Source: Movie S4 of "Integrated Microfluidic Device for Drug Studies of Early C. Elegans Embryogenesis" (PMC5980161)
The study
The authors build a chip that squeezes embryos out of gravid C. elegans worms, holds each in a trap, and lets drugs be flowed over them during imaging.

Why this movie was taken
It is the no-drug control for a test of the actin polymerization inhibitor Cytochalasin-D. The embryo comes from a perm-1(RNAi) worm, which makes the eggshell permeable, and is in meiosis buffer + 0.1% DMSO. Left: brightfield, with the trap walls around the embryo. Right: widefield fluorescence of the same embryo; GFP::PH marks cell membranes (cyan), mCherry::histone H2B marks chromatin (red). 63×/1.2 objective. Clock in min:s, 0 = first metaphase; 31 frames from -2:00 to 58:00, so about 2 min apart. No scale given.

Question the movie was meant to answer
How do the chromatin, membranes and cell divisions of a permeabilized, trapped embryo change over time without the drug?

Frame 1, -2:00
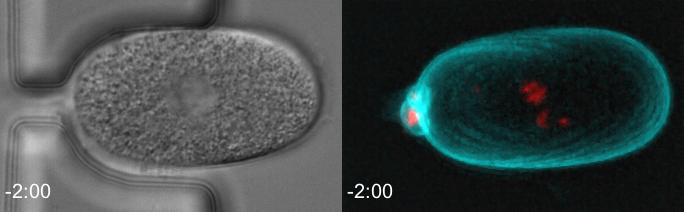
This is a one-cell C. elegans embryo just before its first mitosis. Normally the egg finishes meiosis by discarding chromosomes in polar bodies, and the maternal and sperm pronuclei meet and rotate onto a spindle along the long axis. Cortical polarity and pulling forces then shift that spindle posteriorly, and an actomyosin ring cuts the zygote into a larger AB and a smaller P1. Cytochalasin-D should block the ring but not chromosome segregation. This no-drug embryo tests whether permeabilization, DMSO and trapping leave both intact.

Now the zygote is probably in prometaphase. GFP::PH outlines a single cell with no internal membrane, while H2B marks compact, clumpy chromatin in and beside a blurred clearing among the yolk granules, consistent with pronuclear envelopes breaking down. Two H2B bodies, one large and one small, sit in bright membrane at the tip facing the trap channel. They are probably polar bodies, which would make that end anterior.

The chromatin is not a simple pair of pronuclei: there is one large, grooved mass, possibly both parental sets side by side, two smaller bodies nearby and a faint spot toward the presumed anterior. Two apparent polar bodies argue against complete failure of extrusion. The extras could be chromosomes not yet gathered, or chromatin from a partly resorbed polar body, since overly strong perm-1(RNAi) causes resorption of the second polar body (PMC3173474). Whether they join the metaphase plate should help tell.

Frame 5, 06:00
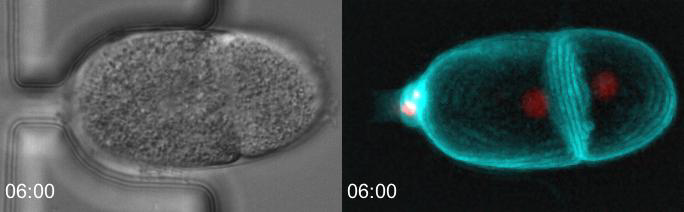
The zygote completes an asymmetric first division, so both chromosome segregation and cytokinesis work in this permeabilized, trapped embryo. By 00:00 the scattered H2B bodies have gathered into a plate, with one small fragment beside it, and the plate sits posterior of centre, consistent with stronger posterior cortical pulling on astral microtubules. At 02:00 anaphase has separated two compact, similar chromatin masses with no visible bridge or laggard. The extra bodies were therefore probably chromosomes still congressing, although surplus chromosomes hidden in the plate cannot be excluded; a faint anterior spot stayed outside the spindle.

A furrow then cuts between the masses by 04:00, presumably driven by an actomyosin ring, and by 06:00 GFP::PH spans the whole boundary. Its parallel stripes probably reflect a tilted membrane sampled in stacked focal planes. The larger cell, AB, lies on the polar body side, supporting that end as anterior; P1 is posterior. Both nuclei have swollen and their H2B signal has dimmed as chromatin decondenses into interphase.

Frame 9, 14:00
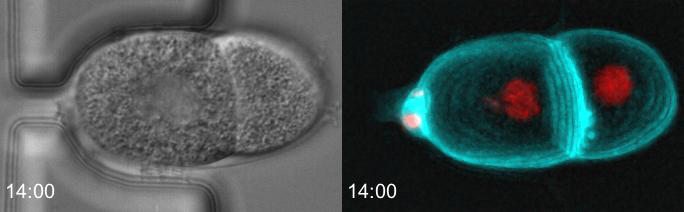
Both cells pass through interphase and head toward their second mitosis, with AB ahead of P1. By 08:00 the AB nucleus has moved from the new boundary to mid-cell, probably as its centrosome asters recentre it. Both nuclei swell and their H2B signal strengthens, consistent with DNA replication and histone import. At 14:00 AB chromatin is lumpy and its yolk-free clearing broader and blurred, suggesting late prophase or envelope breakdown, whereas P1's is still round and even. In other embryos, more PLK-1 in AB and a stronger replication checkpoint in P1 produce this lag (PMC7859328).

A small H2B body appears on the anterior side of the AB nucleus, as a bulge at 10:00 and distinct by 12:00, so some chromatin sits outside AB's main nucleus. It could be the anterior spot that stayed outside the first spindle and was inherited by AB, although that spot cannot be followed between 04:00 and 08:00. A micronucleus left by the first mitosis is the alternative.

GFP::PH-rich membrane gathers on the boundary and bulges into P1, possibly at the midbody remnant, which a daughter cell normally engulfs (PMC5087666), though ruffles or blebs are possible.

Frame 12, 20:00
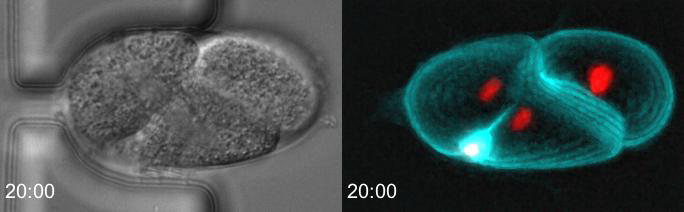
AB divides first and, by skewing inside the egg, sets up the dorsal-ventral axis. Its chromosomes congress at 16:00, and at 18:00 anaphase separates two compact masses across the long axis. By 20:00 the division axis has tilted. In normal embryos the elongating transverse spindle is too long for the egg's width, and chiral cortical flows also turn it (PMC7394549), so one daughter slides posteriorly. The posterior one here is presumptive ABp, marking its side as dorsal, while P1 is displaced ventrally and their boundary turns oblique.

A one-sided furrow has cut between the AB masses but does not clearly reach the opposite boundary, so cytokinesis is probably unfinished. The polar body material, whose two H2B bodies were still at the anterior pole at 18:00, now sits at the furrow's mouth about a quarter of the egg's length away, with its chromatin no longer resolved into two. Cortical flow and cell sliding probably carried it there.

P1 lags: its chromatin is still broad at 18:00 and compact, probably near metaphase, at 20:00.

AB's small anterior body merges into a tail on the congressing chromosomes at 16:00, and anaphase leaves no visible fragment, so it probably joined the spindle.

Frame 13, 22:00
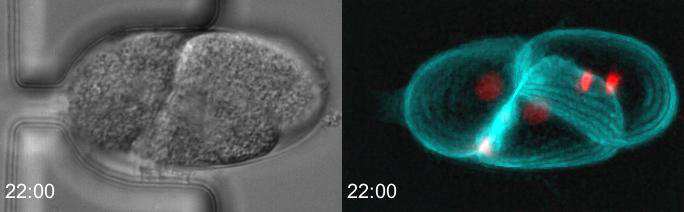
AB finishes cytokinesis as P1 enters anaphase, so the embryo is almost four-celled. GFP::PH now forms a continuous sheet from the polar body material to P1, replacing the one-sided furrow and separating ABa from presumptive ABp. Both AB nuclei are round and their H2B signal is dim, meaning their chromatin has decondensed after mitosis.

A small body with its own weak H2B signal now lies partway along the new ABa–ABp sheet, while the brighter H2B body stays at the surface. The AB furrow has therefore probably drawn the smaller polar body inward as it closed. It lies between the cells here; engulfment is not shown.

P1's chromatin has split into two compact masses along the egg's long axis with no visible bridge, about 4 min after AB's anaphase. In normal embryos the lag is roughly 2 min (PMC7859328), a difference that 2-min sampling cannot establish. AB's spindle began transverse, whereas P1's lies lengthwise, as expected when P1's centrosomes rotate toward the contact with AB. No furrow is visible in P1 yet.

The ABp–P1 boundary has broadened into a striped sheet, and one P1 mass overlaps it in projection. ABp and P1 therefore probably lie partly above one another; the dorsal-ventral axis I placed in the image plane is likely tilted through depth, as the embryo rolls or ABp slides over P1.

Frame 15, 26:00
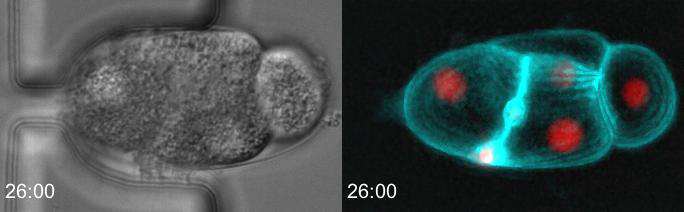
P1 completes an asymmetric division, giving the four-cell embryo: ABa, ABp, EMS and the smaller posterior germline cell P2. Between 22:00 and 24:00 a furrow, presumably actomyosin-driven, cuts between its chromatin masses, and GFP::PH then spans the boundary. The compact masses move apart without a visible bridge and by 26:00 are round, dimmer nuclei, consistent with mitotic exit. Both AB nuclei are already swelling and brightening in interphase while moving apart, so AB's lead persists.

EMS and ABp overlap: the EMS nucleus lies within the striped ABp–EMS sheet, whose visible extent shrinks toward P2. This supports rolling or sliding through depth. Both cells appear to border P2; in normal embryos, P2 uses Delta-like APX-1 to instruct ABp and Wnt signalling to polarize EMS, but neither signal is visible here.

The body caught on the ABa–ABp boundary rounds up into a GFP::PH-rich profile and keeps a weak H2B core. That chromatin favours a polar body pinned between the two cells over AB's midbody remnant, which should contain none. The brighter H2B body remains at the surface.

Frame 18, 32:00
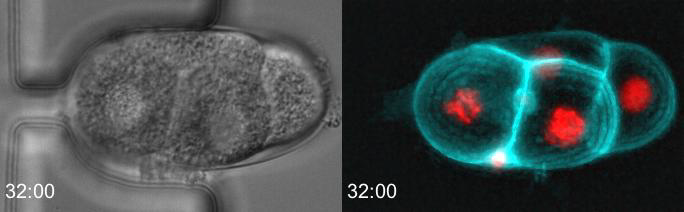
The four-cell embryo is running its next cell cycle lineage by lineage, and the AB daughters are first to prepare for mitosis. After 26:00 the ABa nucleus moves to mid-cell, probably recentred by its centrosome asters. By 32:00 its H2B signal has resolved into thick strands and ABp's is bright and lumpy, so both are in prophase, ABa looking slightly ahead, while P2's chromatin is still round and even. EMS is too blurred to stage.

P2, round and set off by a cleft at 26:00, has flattened against its neighbours, probably as cortical tension falls after cytokinesis and cadherin adhesion widens contacts. The ABp–EMS boundary narrows from stripes to a line, so it now stands more upright in depth and the diamond arrangement is clearer, although the EMS nucleus still straddles it.

The body on the ABa–ABp boundary dims in GFP::PH, resolving a rim around a paler centre, and its weak H2B core persists. It therefore still looks like a polar body held between, or already inside, the AB daughters. In normal embryos an AB blastomere engulfs the second polar body about 5 min after the four-cell stage begins (PMC11581207), so uptake could have occurred by now, but nothing here marks it.

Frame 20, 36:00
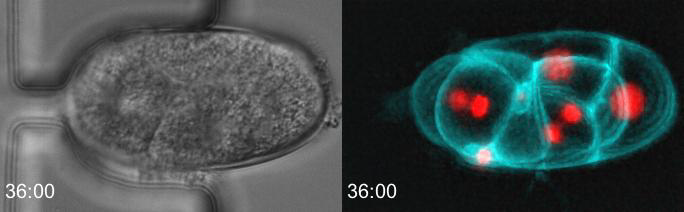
ABa and ABp divide in near synchrony, taking the embryo toward six cells while EMS and P2 remain undivided. Their H2B condenses into compact, probably metaphase masses at 34:00, and by 36:00 each has separated into two with no visible bridge, so ABa's slight prophase lead does not show at this sampling.

One mass in the ABa pair is dimmer and lies close to its partner in projection, suggesting that the spindle runs largely through depth, as expected for the normal left-right AB divisions. GFP::PH fits this: the single ABa-ABp boundary opens into a fan, and offset outlines overlap in both lineages, as if the daughters were stacked and skewed. In normal embryos chiral actomyosin flows drive such skew, but depth is unresolved here, so handedness and completed cytokinesis are uncertain.

P2's nucleus is larger and brighter but still round, and EMS's remains blurred. The internal body retains a faint H2B core, strengthening the trapped polar body reading.

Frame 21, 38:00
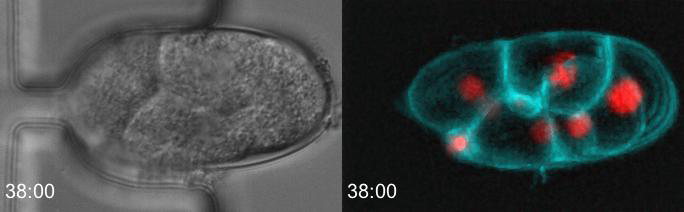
ABa and ABp leave mitosis, and the embryo is now probably six-celled, while EMS enters its own division. The AB chromatin masses that were compact at 36:00 are rounder, dimmer H2B nuclei, as expected when chromatin decondenses. The ABp pair has moved apart, and a GFP::PH boundary runs between them, so ABp cytokinesis looks complete or nearly so. In the ABa lineage one nucleus is clear and the other is only a faint smudge beside it, supporting daughters stacked through depth; their dividing membrane cannot be resolved.

EMS chromatin has condensed from a blurred disc into a bright, irregular mass, probably prometaphase, and P2's has turned lumpy, suggesting prophase. EMS therefore trails AB and probably leads P2, the normal order.

EMS now has sharp borders with the ABa lineage and P2. Rolling or cell rearrangement could explain this, but refocusing probably contributes. The internal body, still with a trace of H2B, is flattened against EMS, probably squeezed at this new cell junction.

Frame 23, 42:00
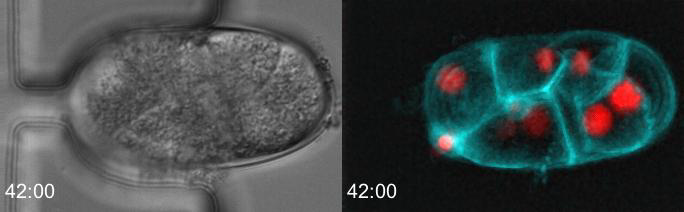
EMS divides into presumptive MS and E, bringing the embryo to about seven cells as cytokinesis finishes. By 40:00 its H2B has separated into two parallel anaphase plates, about 4 min after AB's, with no visible bridge. The plates move apart along the egg's long axis, and by 42:00 a GFP::PH boundary rises between dimmer, rounder masses; its outer end is faint, so closure is uncertain. In normal embryos Wnt and MES-1/SRC-1 signalling from P2 orients this spindle and makes the P2-side daughter E, the gut founder. The axis fits, but fate is not reported here.

The clear AB nuclei swell, as expected in interphase, and the boundary between the presumed ABp daughters sharpens into a continuous sheet, supporting completed cytokinesis. The second ABa nucleus, hidden at 40:00, re-emerges faintly at 42:00 beside the anterior ABp nucleus, so the two probably lie stacked in depth. P2's H2B remains one bright, rounded mass without a plate, so its division lags EMS.

The anterior cell withdraws from the trap channel and becomes blunter, probably as the cells rearrange, and the surface polar body slides along it toward the anterior pole. The internal body keeps its H2B core; its GFP::PH rim is clear at 40:00 and faint at 42:00, probably from a shift in depth.

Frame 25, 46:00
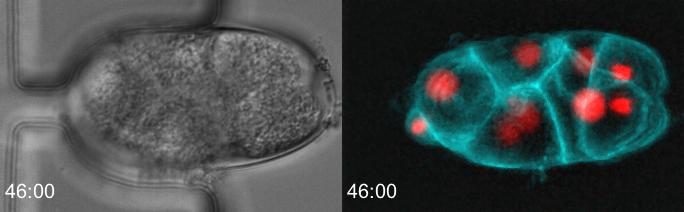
P2, the germline cell, now divides, the last division needed for eight cells. Its H2B mass narrows to a metaphase plate by 44:00, and by 46:00 anaphase has produced two compact masses, with no visible bridge, about 6 min after EMS. The masses part across the egg's long axis. GFP::PH shows a notch at the posterior pole between them, probably P2's furrow starting, though overlapping membranes leave its depth unclear. In normal embryos P2 reverses polarity so that germline P3 is born beside E and C forms dorsally; the mass nearer presumptive E fits P3, but fate is not reported.

The MS–E boundary reaches the outer surface by 44:00, supporting completed EMS cytokinesis. Both nuclei have rounded, consistent with interphase. Two dim AB nuclei, stacked in the middle of the embryo, are now easier to separate, so four AB nuclei can be counted. By continuity the one touching the internal body is probably ABp's and the other ABa's.

The embryo's posterior draws back from the shell while its anterior tapers toward the channel, perhaps through P2 rounding and furrowing. The surface polar body continues to the anterior pole, having lost its place beside the ABa–ABp contact. The internal body shows a rim and H2B core again, so its brief dimming was not a loss.

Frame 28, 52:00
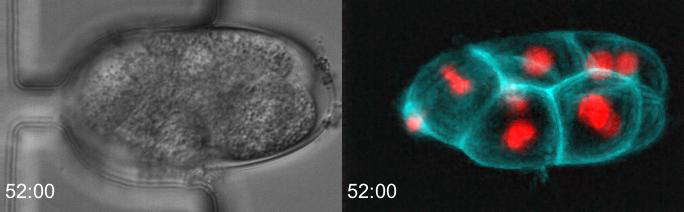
P2 finishes mitosis, giving a probable eight-cell embryo, and the AB lineage then starts its next round. By 48:00 the presumptive P3 and C chromatin has rounded and dimmed into nuclei. A GFP::PH boundary forms between them, supporting completed cytokinesis, though stacked outlines hide the closure. P3 lies beside presumptive E, while C lies on the dorsal side, its nucleus coming to overlap that of an ABp daughter in projection. This fits the normal arrangement.

The AB cells go from interphase to mitosis in the last few minutes. The anterior ABa daughter's H2B is lumpy at 50:00 and an oblique metaphase plate at 52:00. The posterior ABp daughter and the brighter of the two stacked middle nuclei, probably the second ABa daughter, condense into compact masses, probably prometaphase or metaphase. The dimmer middle nucleus, probably the second ABp daughter, has also shrunk and brightened beside the internal body but is too deep to stage. This metaphase comes about 16 min after the last AB anaphase, so anaphase should follow on a cycle close to the 18 min that separated AB's division from that of its daughters. MS and E remain round and uncondensed, so lineage-specific timing persists without the drug.

The internal body stays where ABa and ABp descendants meet MS.

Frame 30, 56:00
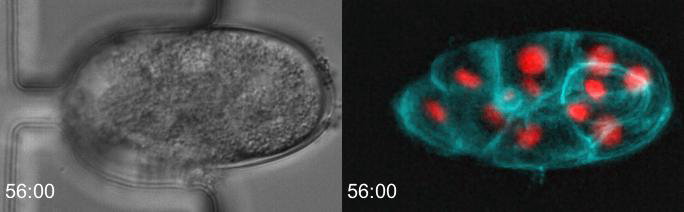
The four AB granddaughters divide almost together, taking the embryo from eight cells toward twelve. By 54:00 the anterior one is in anaphase. Paired H2B masses also appear in both middle AB cells: a bright pair from the probable second ABa daughter, and a fainter pair flanking the internal body from the probable anterior ABp daughter. The posterior ABp daughter is still one compact mass and splits by 56:00, so synchrony is close but not exact. No bridge is visible. At 56:00 one mass of the middle pairs cannot be resolved, probably through overlap in depth.

GFP::PH shows an indentation between the anterior pair, consistent with a furrow; closure elsewhere is hidden. MS, E, P3 and the now uncovered C nucleus stay round, keeping lineage timing distinct.

The posterior refills the shell, probably as cells rearrange. The surface polar body at the anterior tip disappears, perhaps shifted out of focus. The internal body shows a clear membrane rim around condensed H2B. In normal embryos an engulfed second polar body keeps its membrane and condensed chromosomes until phagolysosomal enzymes disperse them (PMC11581207). Intact contents therefore fit a polar body not yet broken down, whether or not it has been taken up.

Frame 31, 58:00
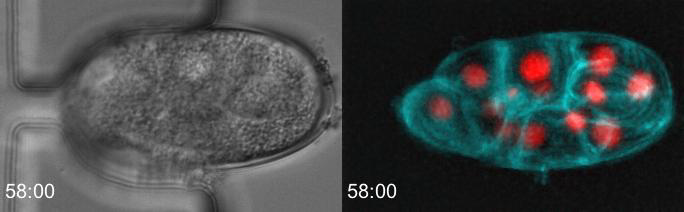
The AB cells leave mitosis, and the embryo ends the movie at about twelve cells. Most AB chromatin masses that were compact at 56:00 are now rounder and dimmer in H2B, as nuclear envelopes re-form and chromatin decondenses. The pair from the posterior ABp daughter, the last to split, stays compact and bright. A faint mass now appears beside the middle pair from the probable second ABa daughter, probably the one I could not resolve at 56:00. Eight AB nuclei plus MS, E, P3 and C can therefore be counted, though the dim ones are too deep to pair with certainty.

GFP::PH now curves as a boundary between the anterior pair, whose tip cell has rounded up, so that furrow has closed or nearly so; closure in the other pairs is hidden by stacked membranes. MS has the largest nucleus, bright and still smooth, probably late in interphase and next to divide in a normal embryo.

The internal body loses its rim again but keeps a condensed H2B spot, so its rim is a poor guide to its fate. As a control, this embryo keeps chromosome segregation, cytokinesis and lineage timing working for an hour without the drug.

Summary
A zygote becomes a patterned embryo by coupling chromosome segregation to actomyosin cytokinesis, while polarity makes daughters unequal in size, timing and orientation. Here scattered chromatin gathered into a metaphase plate by 00:00, separated at 02:00, and a furrow split larger AB from smaller P1 by 06:00. AB entered anaphase at 18:00, its division axis skewing within the egg, and P1 followed at 22:00 along the long axis. As AB's furrow closed, a small H2B-bearing body, probably a polar body, was drawn onto the new ABa–ABp boundary and stayed inside the embryo. A four-cell embryo was present by 26:00, with boundaries that shifted through depth as cells slid or the embryo rolled. ABa and ABp segregated together by 36:00, EMS at 40:00 and P2 at 46:00, giving about eight cells by 48:00. The four AB granddaughters divided at 54:00–56:00, giving about twelve nuclei at 58:00, while MS, E, P3 and C stayed in interphase. Across cycles, H2B condensed and separated without visible bridges, then dimmed and rounded, and GFP::PH boundaries followed where they could be resolved.

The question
The movie answers it clearly for this embryo's early divisions and partly later. Chromatin cycles normally and membranes partition the cells: one cell at -2:00, anaphase at 02:00, furrow and boundary at 04:00–06:00, the next round at 18:00–26:00, then 34:00–48:00 and 52:00–58:00. Permeabilization, trapping and DMSO therefore do not stop division for an hour, in line with normal early timing reported for perm-1(RNAi) embryos (PMC3173474). This is the untreated embryo: the paper's other movie carries the drug label at 12:00–25:30, and its AB also enters anaphase at 18:00 but forms no furrow, keeping two nuclei in one cell and later scattering its chromosomes into many groups at 36:00. Here AB cleaves by 22:00, so the comparison separates cytokinesis from the chromatin cycle. Completed furrows are hard to verify after 36:00 because membranes stack in depth, and cell fates are not reported. Permeability is not tested here, and one embryo per condition shows no variability.

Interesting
First, two H2B bodies sit at the anterior tip until 18:00; after AB's furrow closes, one remains at the surface and a smaller, membrane-rimmed one lies on the ABa–ABp boundary from 22:00 to the end. It is probably the second polar body (moderate to high confidence), though engulfment is not shown. In normal embryos AB blastomeres engulf the second polar body about 5 min after the four-cell stage (PMC11581207); entry with the furrow would place it early. Volumetric imaging from meiosis, with a phagosome marker and *ced-1* loss, would test its origin and uptake.

Second, chromatin at -2:00 is in three bodies plus a faint anterior spot. Most joined the plate, so late congression is likely. The spot stayed out, and may be the small body seen beside the AB nucleus at 10:00–14:00, which then joined AB's spindle (low confidence, because it is lost between). Two bodies at the tip make complete failure of polar body extrusion unlikely, but partial resorption, a known effect of strong perm-1(RNAi) (PMC3173474), remains possible. Filming meiosis and counting chromosomes or kinetochores would distinguish these.

Third, the posterior-lineage delay seems to grow: P1 trails AB by about 4 min and P2 trails EMS by about 6 min. P1 normally lags about 2 min (PMC7859328), yet P1 in the drug-treated embryo shows a similar 4–5 min lag, so chip temperature or perm-1(RNAi) could stretch it, or sampling could (fairly sure of the order, less of the size). Faster imaging of many embryos, with and without perm-1(RNAi), and with *chk-1* or *atl-1* depletion, would test it.

